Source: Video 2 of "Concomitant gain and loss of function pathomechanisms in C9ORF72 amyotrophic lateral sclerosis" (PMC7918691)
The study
The authors grow spinal motoneurons from human induced pluripotent stem cells of healthy donors and of ALS patients with a hexanucleotide repeat expansion in C9ORF72. The cells sit in microfluidic chambers where only axons enter 900 µm long microchannels, and organelles in the axons are filmed live at different culture ages.

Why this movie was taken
It is the lysosome part of the basic comparison of control and C9ORF72 axons. Lysosomes are stained with LysoTracker Red DND-99, shown in a false-colour blue-to-white scale (Cyan Hot). Eight panels: rows from top are control day 21 (D21), C9ORF72 day 21, control day 80 (D80) and C9ORF72 day 80 after seeding into the chambers; left column is the distal channel exit, right column the proximal channel entry, near the cell bodies. A channel usually holds a bundle of axons. Red boxes and red text are the authors' annotation. Epifluorescence, 100×; recorded at 3.3 frames per second for 2 min; the printed clock runs from 0.0 to 119.4 s over 200 frames, about 0.6 s per frame. Scale bar 10 µm.

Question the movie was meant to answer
How do lysosomes move in control and C9ORF72 axons, and does this depend on culture age and position along the axon?

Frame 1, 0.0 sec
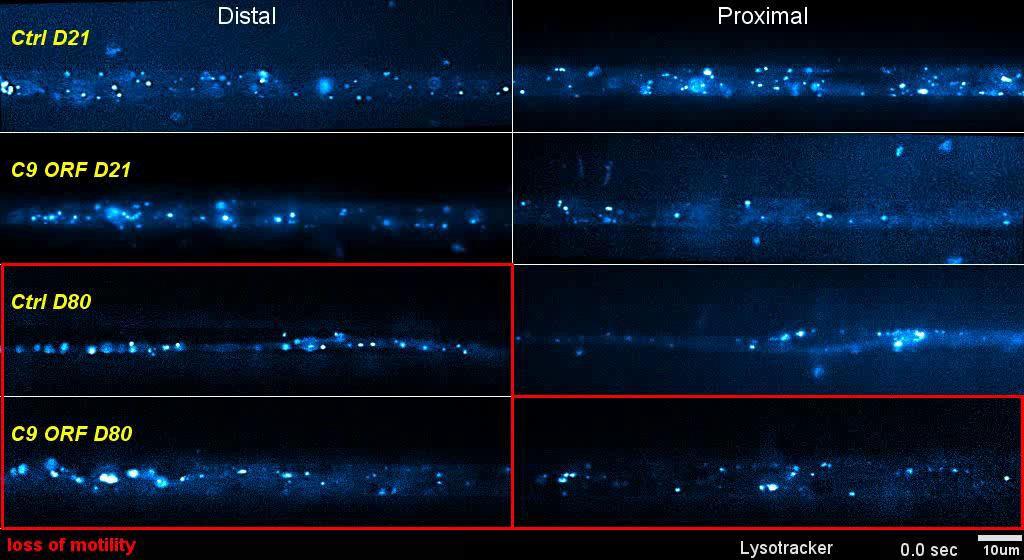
Each channel holds a bundle of motoneuron axons, and the LysoTracker puncta inside them are acidic organelles: lysosomes and probably also late endosomes and autolysosomes, since the dye accumulates wherever the lumen is acidic. In other neurons, kinesins carry these organelles outward along microtubules toward the plus ends, while dynein-dynactin returns them toward the soma, where much of the degradation is completed. Many pause or stay put, so a healthy axon contains both movers and stationary lysosomes. The movie asks whether this traffic fails with culture age or the C9ORF72 expansion, and whether the distal axon suffers before the proximal one.

All eight axon segments retain acidified organelles at the start, so proton pumping persists even at day 80. Control day 21 axons carry many small lysosomes across the bundle at both ends; the proximal C9ORF72 day 21 segment holds fewer. At day 80, control distal lysosomes line up like beads along a thin bundle, and proximal ones gather at a local thickening. The C9ORF72 distal axons contain large, bright bodies, possibly swollen or clustered lysosomes. Such accumulations could reflect stalled transport, but a still frame cannot show motility; the red boxes are the authors' verdict, yet to be tested here.

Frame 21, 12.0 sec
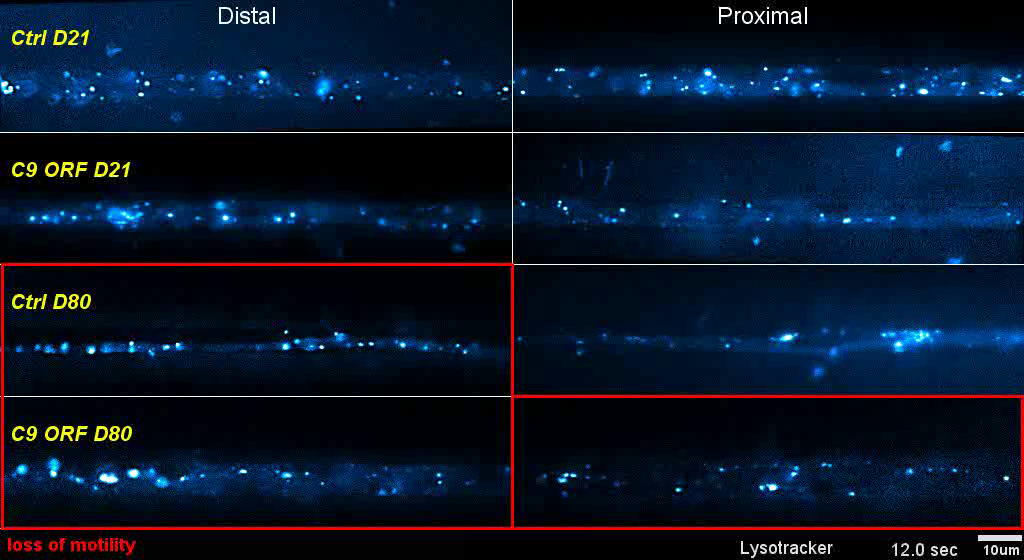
Motors already carry lysosomes through five of the eight segments within 12 seconds. In the distal control day 21 axons, two bright lysosomes leave nearly the same place in opposite directions and cover about 5 µm each, while dimmer ones run past stationary neighbours at up to 2 µm/s. Similar dim runs cross the proximal control and distal C9ORF72 day 21 axons, where most brighter lysosomes stay put. In the proximal C9ORF72 day 21 axons and on the thin stretch of the proximal day 80 controls, bright lysosomes move about 6 µm and dim ones run. Neither the expansion at day 21 nor age alone therefore abolishes transport.

The distal day 80 control beads and the large distal C9ORF72 bodies keep their places, although one faint control lysosome creeps about 2 µm. Most proximal C9ORF72 day 80 puncta are also fixed, but one small lysosome creeps about 3 µm in 9 s and halts beside a stationary one. The stalled organelles remain acidic, so gross loss of acidification is unlikely to be the cause; poor motor engagement, damaged microtubules or tethering are possible. Twelve seconds cannot separate long pauses from permanent arrest.

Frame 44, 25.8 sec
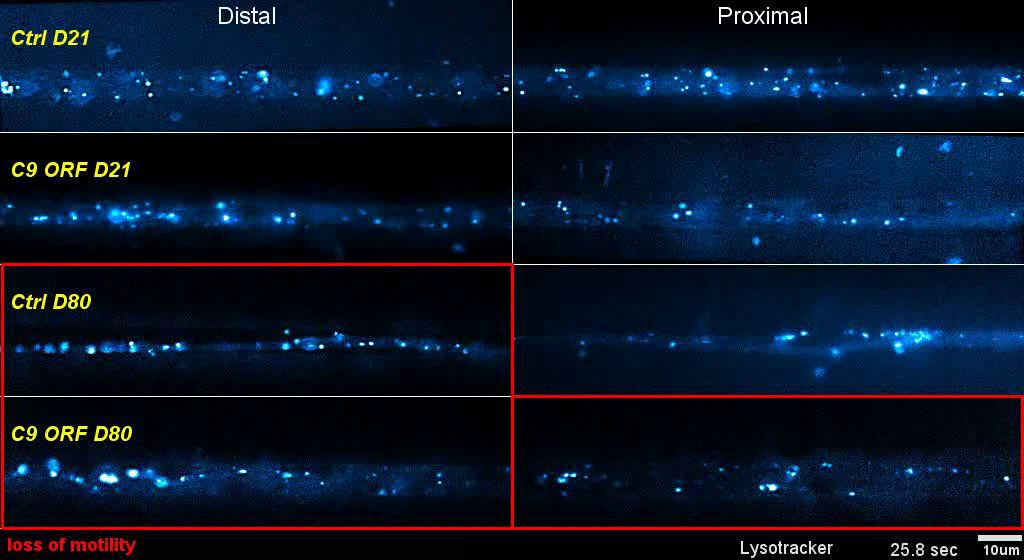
Motors move individual lysosomes in both directions through the proximal C9ORF72 day 21 axons. One leaves a bright spot, which resolves into at least two organelles, and travels about 8 µm while its partner stays; another runs roughly 15 µm the same way at about 1.1 µm/s, and two run 9 to 12 µm the opposite way. Speeds of 0.6 to 1.2 µm/s over such distances suit microtubule motors rather than diffusion, though the frames cannot assign kinesin or dynein.

Proximal day 80 control axons are as active. A bright lysosome runs about 12 µm along the thin stretch away from the thickening while dimmer ones pass the other way, a compact cluster loosens as its lysosomes separate, and one lysosome travels about 12 µm outward from the far side of the thickening. Dim lysosomes also stream through the distal C9ORF72 day 21 bundle, past its brightest cluster, at 1.5 to 1.8 µm/s, so that segment is well supplied with working motors.

The distal day 80 control beads and the C9ORF72 day 80 lysosomes at both ends hold position, including the proximal one that crept earlier, which now pauses. Arrest is therefore likely for most of them, without excluding long pauses.

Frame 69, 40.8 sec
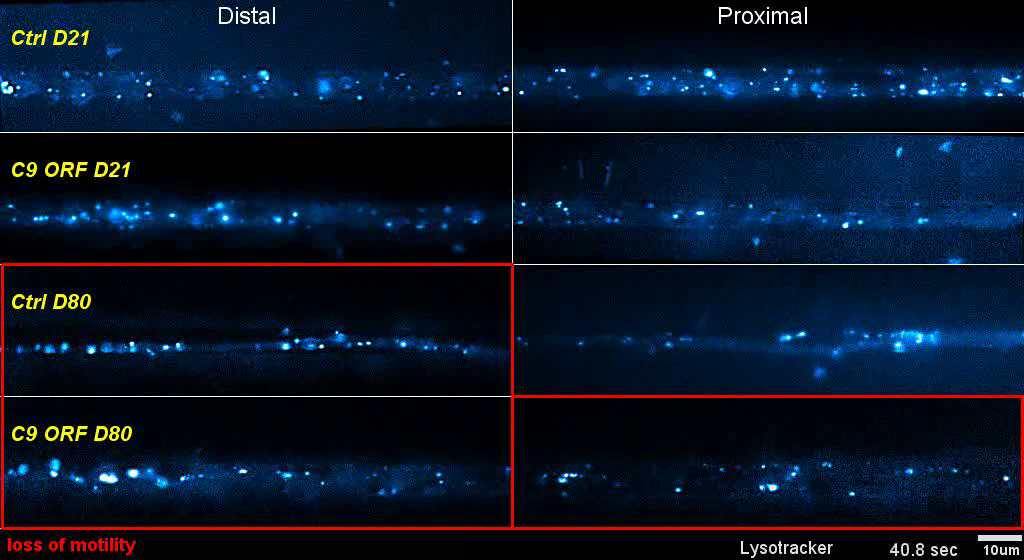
Lysosomes in the young axons alternate runs with pauses. In the distal control day 21 segment, a ring-like signal about 3 µm wide, either a large vesicle or a defocused lysosome, shifts about 6 µm, mostly by 32 s, then nearly stops. Distal C9ORF72 day 21 axons break up a group beside a bright lysosome: part spreads away within a few seconds, leaving one in place, perhaps because only some organelles had motors engaged. In proximal C9ORF72 day 21 axons several lysosomes run in both directions, and a close pair separates by a few micrometres. On the thin stretch of the proximal day 80 control axons, one dim lysosome covers about 12 µm in 6 s, so age has not stopped traffic there.

The C9ORF72 day 80 axons are not wholly still. Near the cell-body end a small lysosome leaves its stationary neighbour and creeps about 6 µm in 15 s, near 0.4 µm/s, in the direction it took earlier; everything around it stays fixed, so drift is excluded. The other C9ORF72 day 80 lysosomes and the distal control beads only wobble or creep by about a micrometre, which suggests tethering, confinement or lost motor engagement. One distal control day 80 organelle dims and blurs, then partly brightens again without travelling, so a focus change is likelier than lost acidity.

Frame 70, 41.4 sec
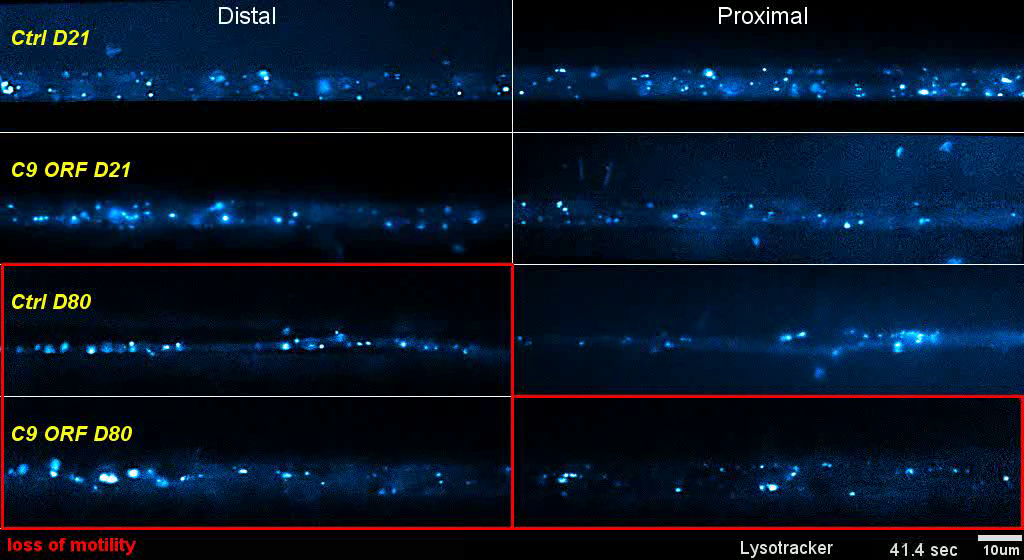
Motor-driven runs already under way in the young axons continue through this 0.6 s step, but only the faster ones show. In the distal control day 21 bundle several dim lysosomes advance 0.7 to 1.4 µm, matching steady runs of 1 to 1.7 µm/s, and the proximal control day 21 bundle has similar movers. In the proximal C9ORF72 day 21 axons one lysosome gains about 0.7 µm; slower ones shift too little to separate a motor step from local jiggling. Most bright lysosomes stand still even where transport works, so in these axons traffic is carried largely by dim organelles.

The distal day 80 control beads and the C9ORF72 day 80 lysosomes keep their spacing and brightness. At the 0.4 µm/s seen in the one proximal C9ORF72 mover, a step would be only about a quarter of a micrometre, so this interval adds nothing on slow movement. The signal just outside the distal control day 21 bundle disappears because the image edge shifted, probably through drift correction, not because an organelle moved or lost acidity.

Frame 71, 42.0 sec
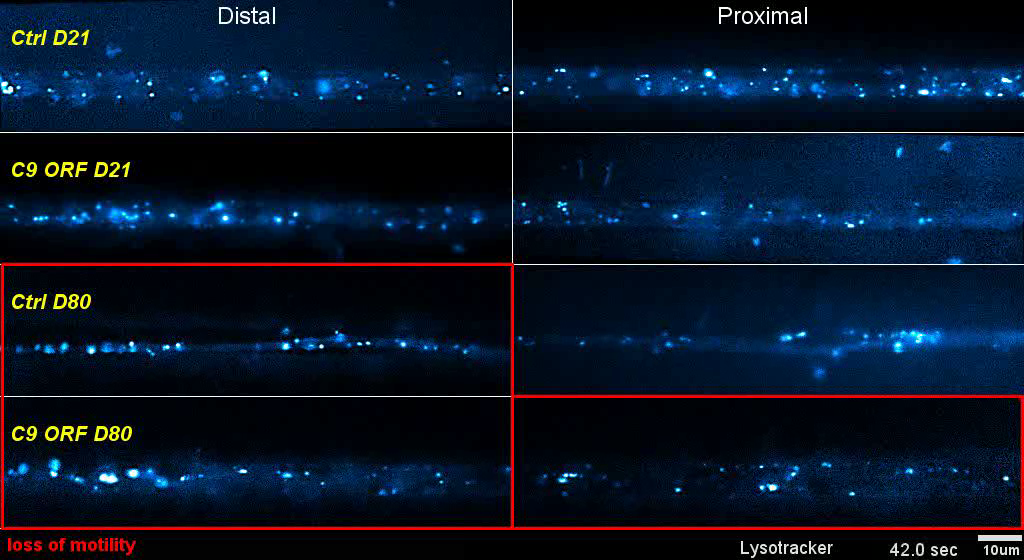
Lysosomes go on running in the day 21 axons during this step. In the proximal C9ORF72 day 21 axons, the bright punctum closes on its fainter neighbour by about 0.7 µm. It had advanced a similar distance in the previous step, so a processive motor run near 1 µm/s is likelier than jiggling. In the distal control day 21 bundle several dim lysosomes again gain 0.7 to 0.9 µm in the same direction as before, past bright ones that do not move.

The bright distal C9ORF72 day 21 lysosomes keep their arrangement, as do the distal day 80 control beads and the C9ORF72 day 80 organelles at both ends. The young axons already differ from those day 80 segments by their dim runners, although 0.6 s is too short to detect creeping in the old ones.

The signal just outside the distal control day 21 bundle is back as the image edge returns, supporting the earlier reading that it was only cropped from view and that no organelle had moved or lost its acidity.

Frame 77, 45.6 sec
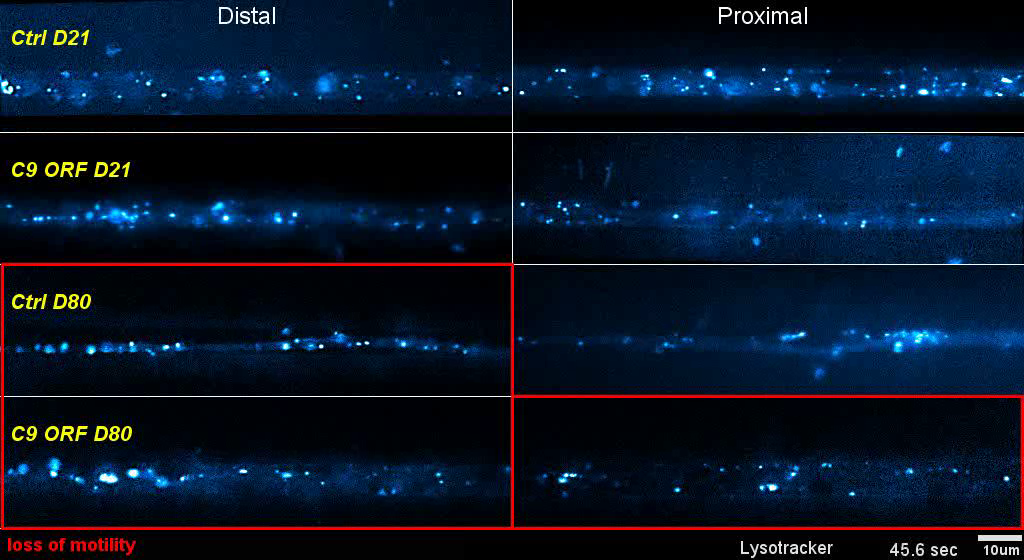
Motors carry single lysosomes through the young axons over a few seconds. In the distal control day 21 bundle, a bright lysosome leaves a close neighbour and advances about 3 µm. It barely moves at first, then progresses steadily in one direction at just under 1 µm/s, which fits a pause followed by processive microtubule transport. Because the neighbour stays, drift cannot explain the run. Dim lysosomes meanwhile run the opposite way through the same bundle at nearly 2 µm/s, so transport here is bidirectional.

In the proximal C9ORF72 day 21 axons, the bright punctum completes about 3 µm and comes to rest against a neighbour that hardly moves. Another bright lysosome near mid-segment starts forward by 2 to 3 µm and now looks drawn out, probably from overlapping organelles or its own motion. Young C9ORF72 axons therefore transport at control-like speed.

In the proximal day 80 control axons a dim lysosome advances about 4 µm toward the thickening while the bright ones there hardly shift. The distal day 80 control beads and the C9ORF72 day 80 lysosomes at both ends keep their spacing, so the contrast with age holds.

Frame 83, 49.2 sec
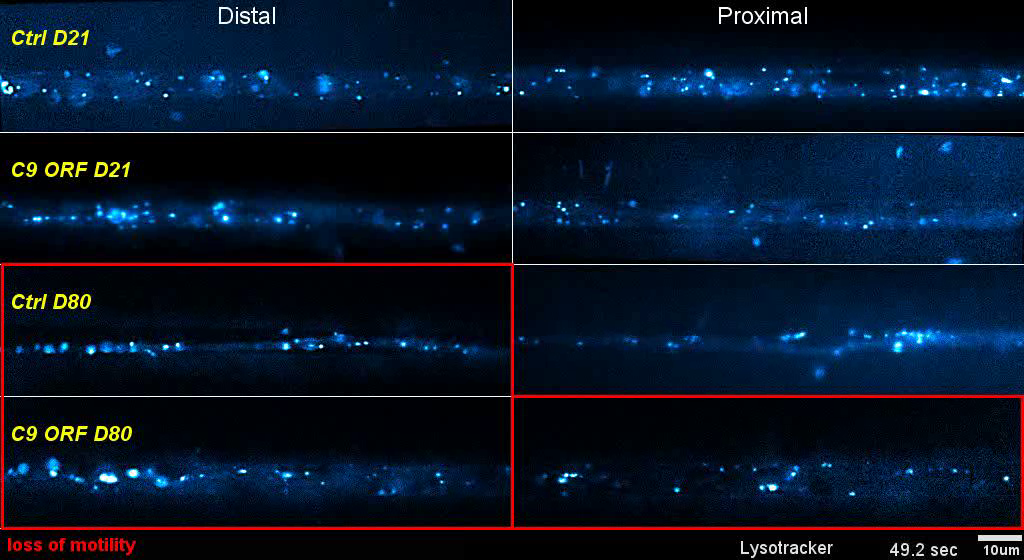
Lysosomes in the young control axons show the other half of saltatory transport: the bright organelle running along the distal day 21 bundle gains just under 1 µm more, then stops by about 47 s some 4 µm beyond the neighbour it left. It stays bright, so stopping did not cost it acidity. Its motors have probably detached, stalled or been opposed by motors of the other polarity, though the frames cannot tell which. Dim lysosomes in the same bundle go on running at 1 to 2 µm/s.

In the proximal C9ORF72 day 21 axons, the lysosome that looked drawn out near mid-segment is compact again and lies about 4 µm further along. It can be followed throughout at about 1.1 µm/s, close to other runs here. A nearby bright pair rearranges by only about a micrometre.

Distal C9ORF72 day 21 axons keep their bright lysosomes in place while dim ones run a few micrometres at about 1 µm/s. The distal day 80 controls and both C9ORF72 day 80 segments show no run. Since a young control lysosome also pauses within these few seconds, stillness becomes meaningful only over the full recording.

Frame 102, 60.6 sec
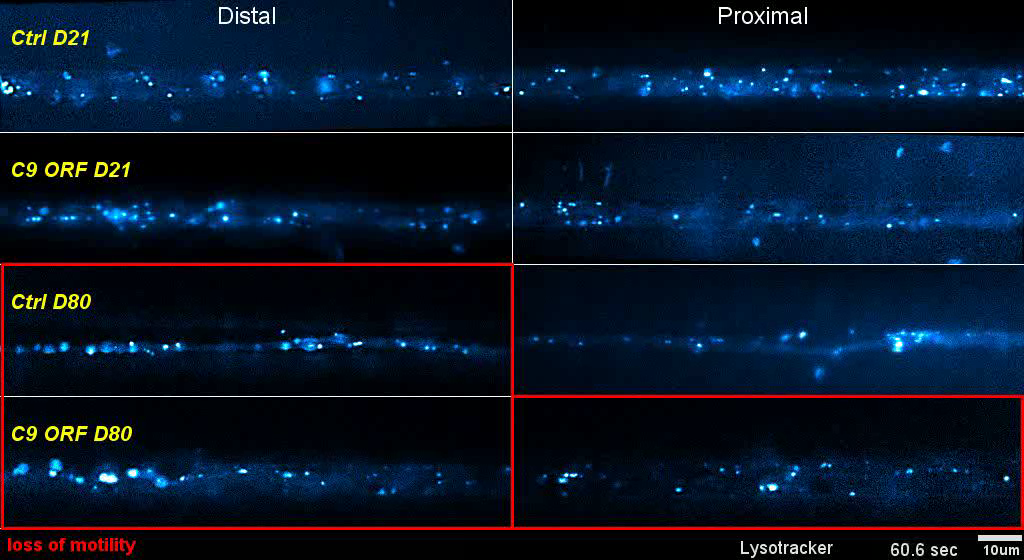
Motors keep lysosomes moving through the proximal C9ORF72 day 21 axons, with different gaits in one bundle. A bright lysosome creeps about 5 µm over the whole 11 s, near 0.5 µm/s, while a neighbour stays fixed, which rules out drift. Behind it, another passes a stationary pair and runs about 6 to 7 µm the same way in the last 5 s, at over 1 µm/s. Its elongated spot fits overlap or its own motion. The slow run probably reflects frequent brief stalls, drag or opposing motors.

Dim lysosomes cross the distal C9ORF72 day 21 axons at up to 1.8 µm/s, as others do in the distal control day 21 bundle, so both young distal axons transport over long distances. Proximal day 80 control axons deliver a lysosome about 6 µm into the thickening over roughly 9 s, where it is lost among the others; capture and passage look alike here.

At one minute, the small lysosome in the proximal C9ORF72 day 80 axons has crept about 4 µm further, at 0.3 to 0.4 µm/s. In the distal day 80 controls one bright lysosome drifts about 1.5 µm to meet a neighbour. The rest, and the distal C9ORF72 day 80 axons, show no run beyond local wobble, which makes ordinary pausing a weaker explanation for most of them.

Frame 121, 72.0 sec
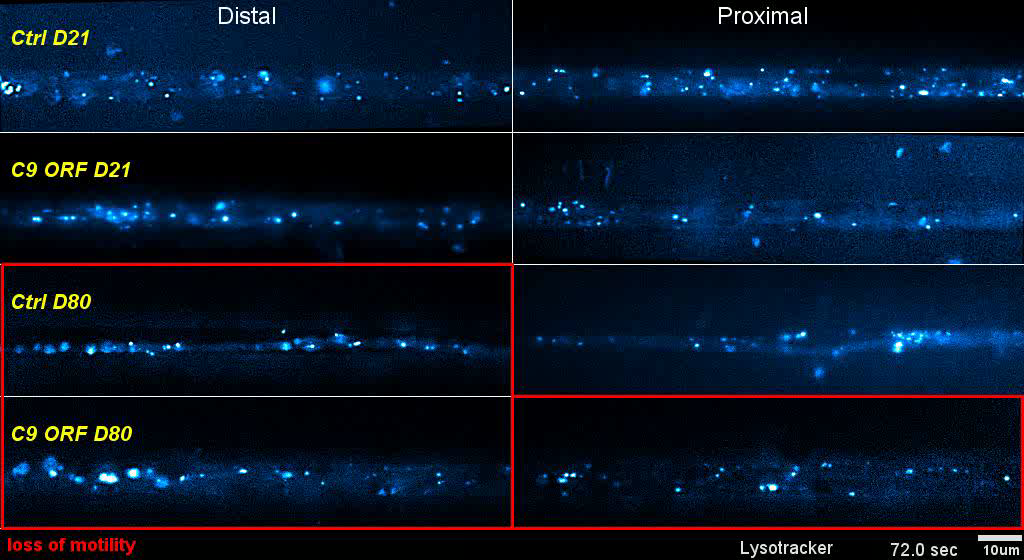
Motors keep redistributing lysosomes in the proximal C9ORF72 day 21 axons. A loose double row at one end of the segment breaks up over the 11 s, and from it one lysosome runs about 15 µm at 1.5 µm/s, passing a stationary one and ending about 2 µm beyond it, so drift cannot explain the change. Two bright lysosomes further along each advance about 10 µm at 0.8 µm/s.

Long runs occur at both young distal ends too: a dim lysosome covers about 24 µm of the control bundle at 2.3 µm/s, and in the C9ORF72 bundle dim ones run 9 to 11 µm at just over 1 µm/s, one of them past the bright pair. Proximal day 80 control axons also move cargo, with several lysosomes on the thin stretch advancing 7 to 10 µm at about 1 µm/s and spreading apart. Age has therefore not removed transport near the soma in control axons.

The small lysosome in the proximal C9ORF72 day 80 axons creeps another 5 µm at 0.4 µm/s among fixed ones, and a bright distal day 80 control lysosome starts to creep, about 2 µm in this time. Large bodies at one end of the distal C9ORF72 segment wobble and change outline in place without travelling; defocus explains their changing brightness as well as lost acidity would.

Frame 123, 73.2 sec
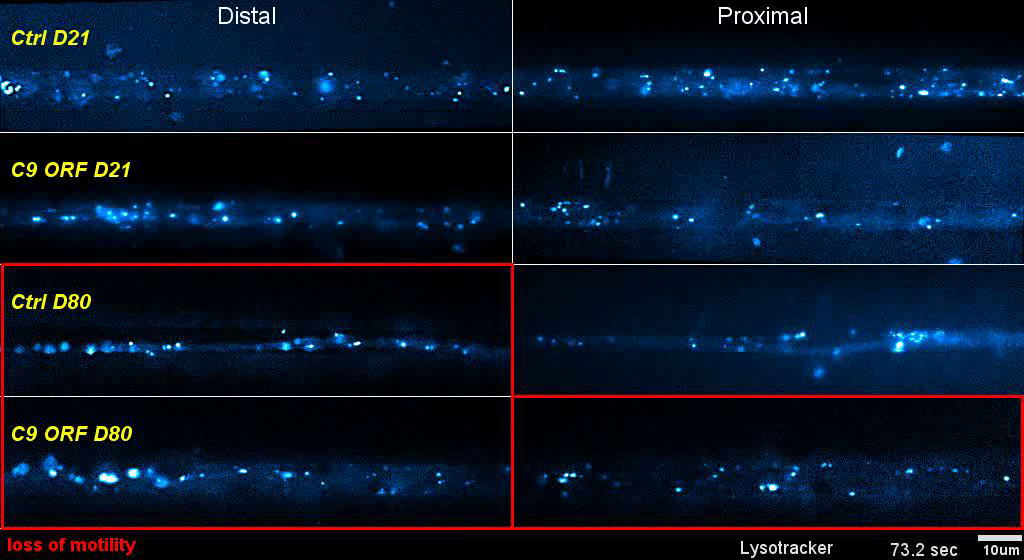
Motors advance one faint lysosome through the distal control day 21 bundle while the brighter lysosomes on either side stay put. It covers nearly 2 µm in 1.2 s, shifting the same way in both steps, so its pace of roughly 1.5 µm/s is faster than that of the bright lysosome that ran here earlier, which went the opposite way. Two other dim lysosomes in the bundle keep a similar pace in the same direction. The fixed neighbours rule out drift, but so short a path cannot identify the motor.

In the proximal C9ORF72 day 21 axons, the bright mid-segment punctum stretches and shifts by under 1 µm, a lysosome beyond the stationary one continues its run by about 1.3 µm, and the group at one end rearranges again. Bright distal C9ORF72 day 21 lysosomes hold their places. In the proximal day 80 control axons, dim lysosomes on the thin stretch advance 1 to 2 µm toward the thickening.

The distal day 80 control beads and both C9ORF72 day 80 segments keep their spacing, but 1.2 s is too short to detect creeping there.

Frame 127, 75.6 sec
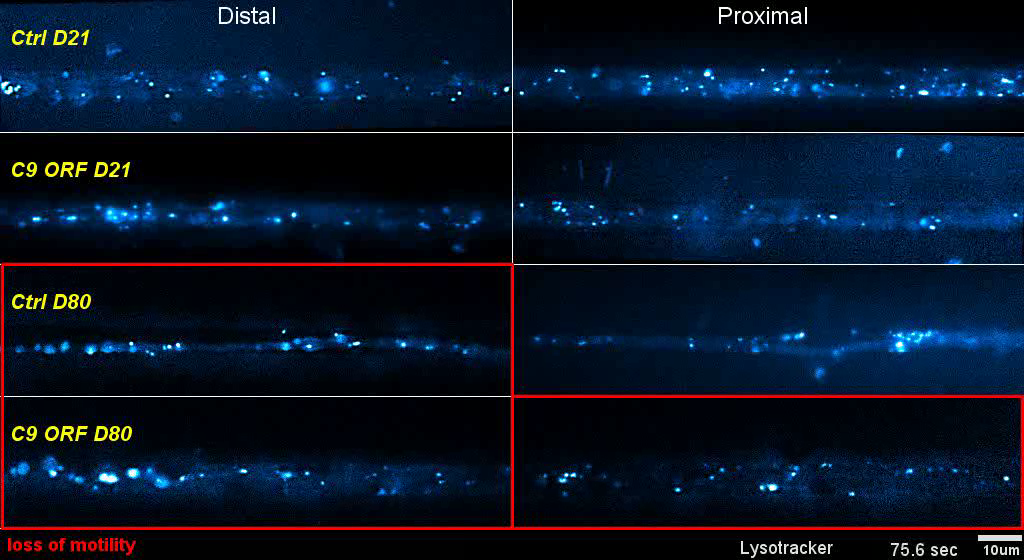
In the proximal C9ORF72 day 21 axons, motors pull a bright lysosome away from a fainter organelle that was lying almost on top of it. The bright one advances about 3 µm in 2.4 s, progressing in each step at slightly over 1 µm/s, while the fainter one and a small punctum behind it stay put. The stretched spot seen earlier was therefore probably two overlapping organelles, and one stalled without blocking the other, perhaps because they lie in different axons or on different microtubules. Another lysosome further back runs about 3 µm the same way, and the group at that end of the segment keeps rearranging.

Proximal day 80 control axons also remain active: lysosomes on the thin stretch advance about 2 to 3 µm toward the thickening, and the bright organelles there hardly move.

In the distal C9ORF72 day 21 axons, as in the distal controls of that age, bright lysosomes stay while dim ones run 3 to 4 µm at 1 to 2 µm/s. The distal day 80 control beads and both C9ORF72 day 80 segments show no run in these 2.4 s.

